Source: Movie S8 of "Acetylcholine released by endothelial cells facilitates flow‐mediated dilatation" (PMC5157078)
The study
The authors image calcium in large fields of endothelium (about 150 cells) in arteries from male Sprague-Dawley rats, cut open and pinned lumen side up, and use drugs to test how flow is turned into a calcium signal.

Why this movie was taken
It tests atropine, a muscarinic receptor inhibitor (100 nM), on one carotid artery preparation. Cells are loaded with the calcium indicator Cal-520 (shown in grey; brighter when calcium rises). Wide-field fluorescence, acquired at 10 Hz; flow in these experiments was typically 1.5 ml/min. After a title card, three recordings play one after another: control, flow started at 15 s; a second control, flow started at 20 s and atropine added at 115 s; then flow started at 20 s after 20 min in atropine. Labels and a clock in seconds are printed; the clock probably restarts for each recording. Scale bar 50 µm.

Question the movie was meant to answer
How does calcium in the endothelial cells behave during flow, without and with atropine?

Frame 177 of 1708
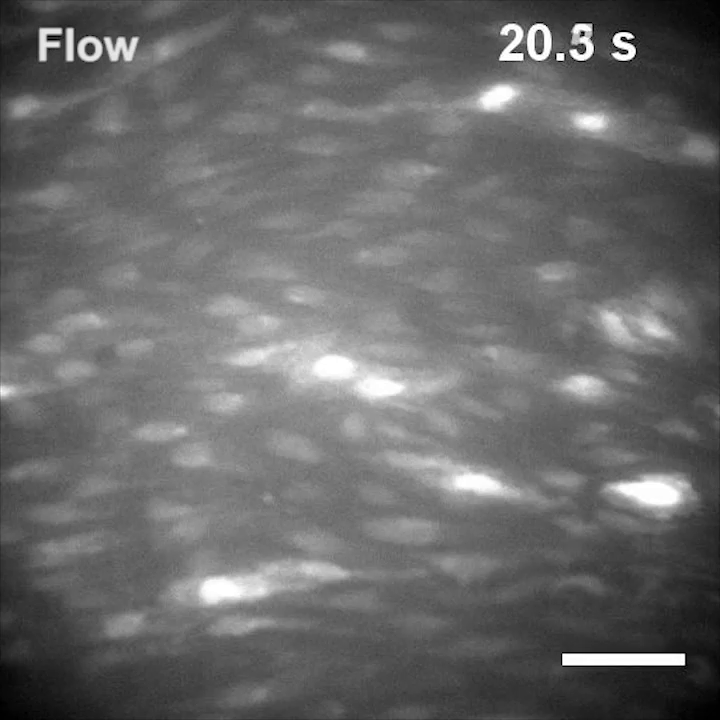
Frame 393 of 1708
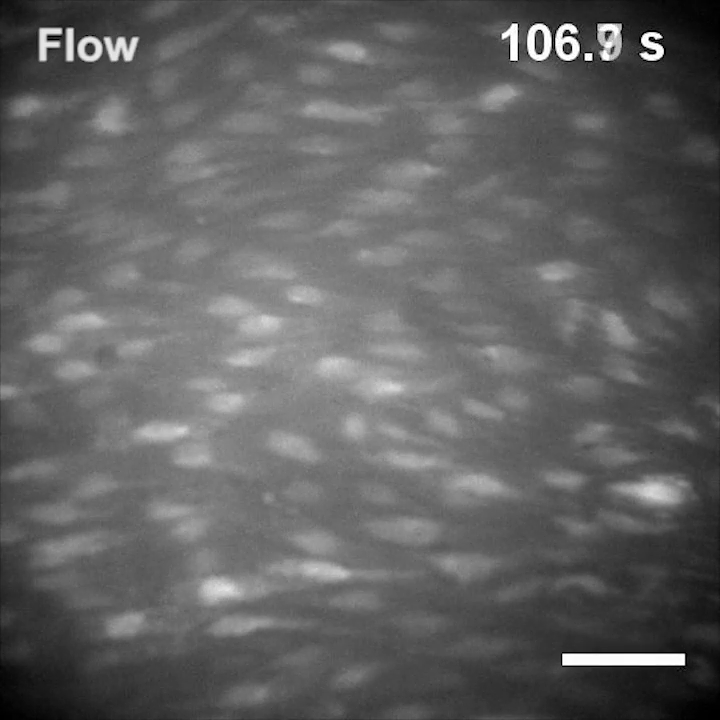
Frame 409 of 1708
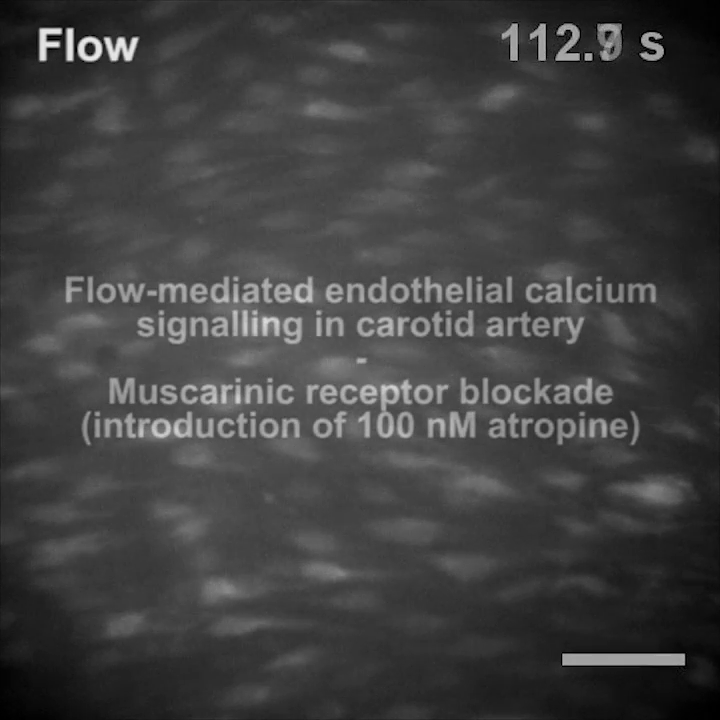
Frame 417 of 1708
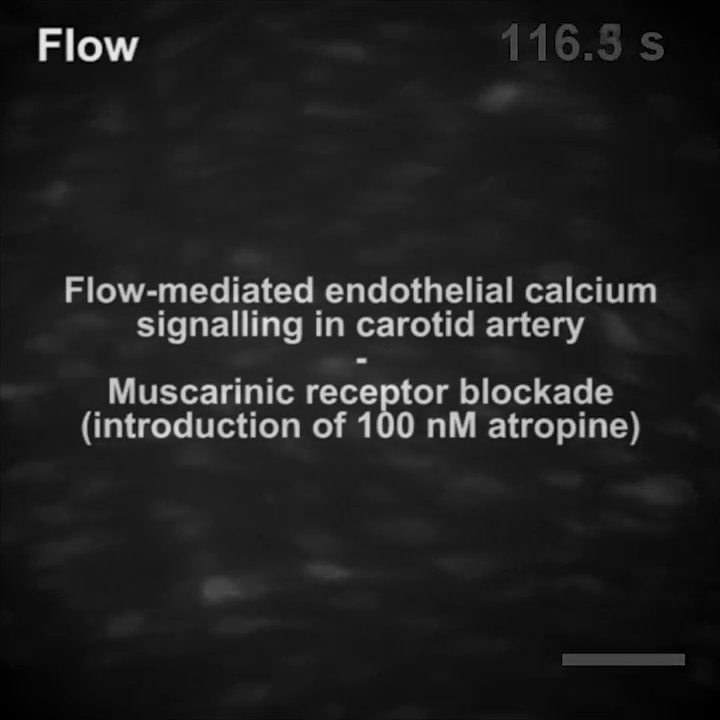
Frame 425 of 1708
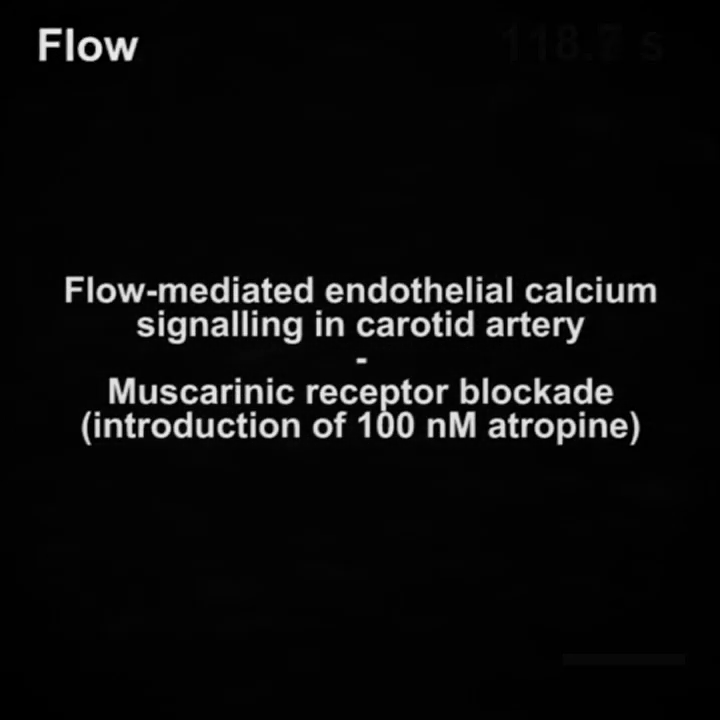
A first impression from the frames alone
The sheet keeps a cell-by-cell fingerprint of flow sensitivity, including each cell's own rhythm. In both drug-free runs the same cells lead and others stay dim. The fastest cells again fire about every 6 to 7 s and others more slowly. Similar onset order, height and interval across an unrecorded gap imply a lasting cell property and not chance triggering. Receptor density, IP3 receptor sensitivity, store refilling or nearness to a transmitter source could set it. Repeatability is seen; the cause is inferred. M3 density is a candidate from other carotid work. An interval preserved separately from amplitude would be more informative than responder identity alone.

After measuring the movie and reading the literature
Artery-lining cells repeat their own calcium rhythm
In one opened rat artery, when flow was started a second time, the strongly responding lining cells repeated nearly the same delay, strength and calcium-pulse interval as before; what sets the interval was not tested.

Three tests are missing: flow was never reversed, no other opened movie repeats drug-free flow, and no receptor or store was measured. The one cross-stimulus test went largely against a fixed private rhythm. With those limits, the first reader's observation is right.

I segmented 150 cells on resting frames and aligned the two drug-free runs. Peak height matched cell for cell (rho 0.94), while a cell compared with its neighbour gave -0.03; brightness and position did not explain it. In the 59 cells with a measurable onset in both runs, latency matched to about 0.3 s (rho 0.94). Of 51 strong cells, 44 gave an interval in both runs, and it matched with rho 0.93, unchanged in widely spaced cells and 0.86 from about 30 s after onset. By spectrum, 15 of 23 independent units agreed within 10%; 8 did not. The fastest cells repeat at about 6 s, several others at 10-14 s.

The interval repeats, not the spike train. Same-cell traces superimpose around onset (r 0.86) and then drift out of phase. Interval is mostly not explained by amplitude, although peak counting finds a weak link in run 1 (rho -0.34). Neighbours also share intervals (rho 0.72), so small coupled groups may own part of the rhythm.

The cause is untested. Amplitude rank is lost in atropine. In Movie S3 amplitude rank is the same under flow and added acetylcholine (rho 0.85), which favours a setting at or after the receptor. Interval rank is only weakly kept there (0.17-0.46) and intervals shorten from about 9 to 6.3 s, so interval depends on drive. Intervals in S3 flow are unreliable (half-to-half rho 0.34), so this test is weak both ways. A repeated shear map is not excluded.

Most of the headline is in the source paper. It states that responses matched to the same cell over three flows were approximately reproducible in five arteries, plots amplitudes in Fig. 2, and reports the shared flow and acetylcholine ranking. Fig. 2F shows one strong cell with a similar early spike train three times. The same group reports reproducible acetylcholine wave patterns and denser M3 in sensitive regions and reproducible sets of responding cells.

What is left as new is per-cell matching of interval and latency, in one artery. Re-analysing the authors' five repeated-flow arteries for interval, then reversing flow and stepping acetylcholine dose in the same cells, would decide it.

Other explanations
1. The same local shear or solution path each time. For: flow direction not reversed; latency shares with neighbours (rho 0.66). Against: amplitude has no neighbour correlation (-0.03), no front along x or y, S3 amplitude rank holds under added acetylcholine. About 15% as main cause; not excluded for latency or interval.
2. Fixed nearness to an endogenous acetylcholine source. For: atropine-sensitive. Against: S3 amplitude rank holds when acetylcholine is in the perfusate. The drop in S3 interval rank fits this rival for interval. About 10%.
3. Coupled groups and not single cells own the rhythm. For: neighbour interval rho 0.72; source paper describes multicellular waves. Against: thinned and unit-level results unchanged; distant 6 s units mostly not in phase (one pair of ten at r 0.69). About 10% as main cause.
4. Optical artefact (dye load, focus, glare). Against: partials and thinning. Glare does inflate neighbour agreement. Under 3%.
5. Pump or mechanical beat. Against: cells run at 5-22 s and drift in phase; field changes are near flat in atropine with flow on. Under 2%.

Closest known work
Nearest: PMC5157078 (source, opened in passages and figures). Same cells, same flow, three activations, amplitudes reproducible, flow/acetylcholine rank order stated. Left as new: only the per-cell matching of interval and latency between runs.
PMC4836367 (opened in passages): same group, acetylcholine; wave progression approximately reproducible on repeat; sensitive cells cluster; M3 denser in sensitive regions. Differs: agonist and first wave, not later interval. Its clustering by sensitivity was not seen here as a neighbour amplitude correlation.
PMC9170162 (opened in passages): spatial pattern of responding cells highly reproducible for acetylcholine and histamine. Differs: which cells, not their interval.
PMC10754692 (opened in passages): HEK-cell spike trains with large cell-to-cell variability and store adaptation. Differs: no repeat-run matching in passages read.
PMC5381697 (opened in passages): review on heterogeneity and refractory release.
PMC5646906 (opening only). Older 'calcium fingerprint' work in hepatocytes and insulinoma cells is recalled from memory, not retrieved by searches, so priority outside endothelium is unsettled.

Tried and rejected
Duplicate clip: rejected, runs dephase. Dye load and illumination: rejected by partials. Neighbour glare: neighbour null and thinning; it inflates neighbour interval agreement but does not explain the result. Peak-interval quantisation: checked by spectrum. Agreement from the first spikes alone: rejected, late-only rho 0.86. First segmentation split cells (224 pieces), redone at 150. A fixed private rhythm across stimuli: not supported by S3. Complete independence of interval and amplitude: not supported in run 1 by peak counting (rho -0.34). S1 and S9 viewed only.

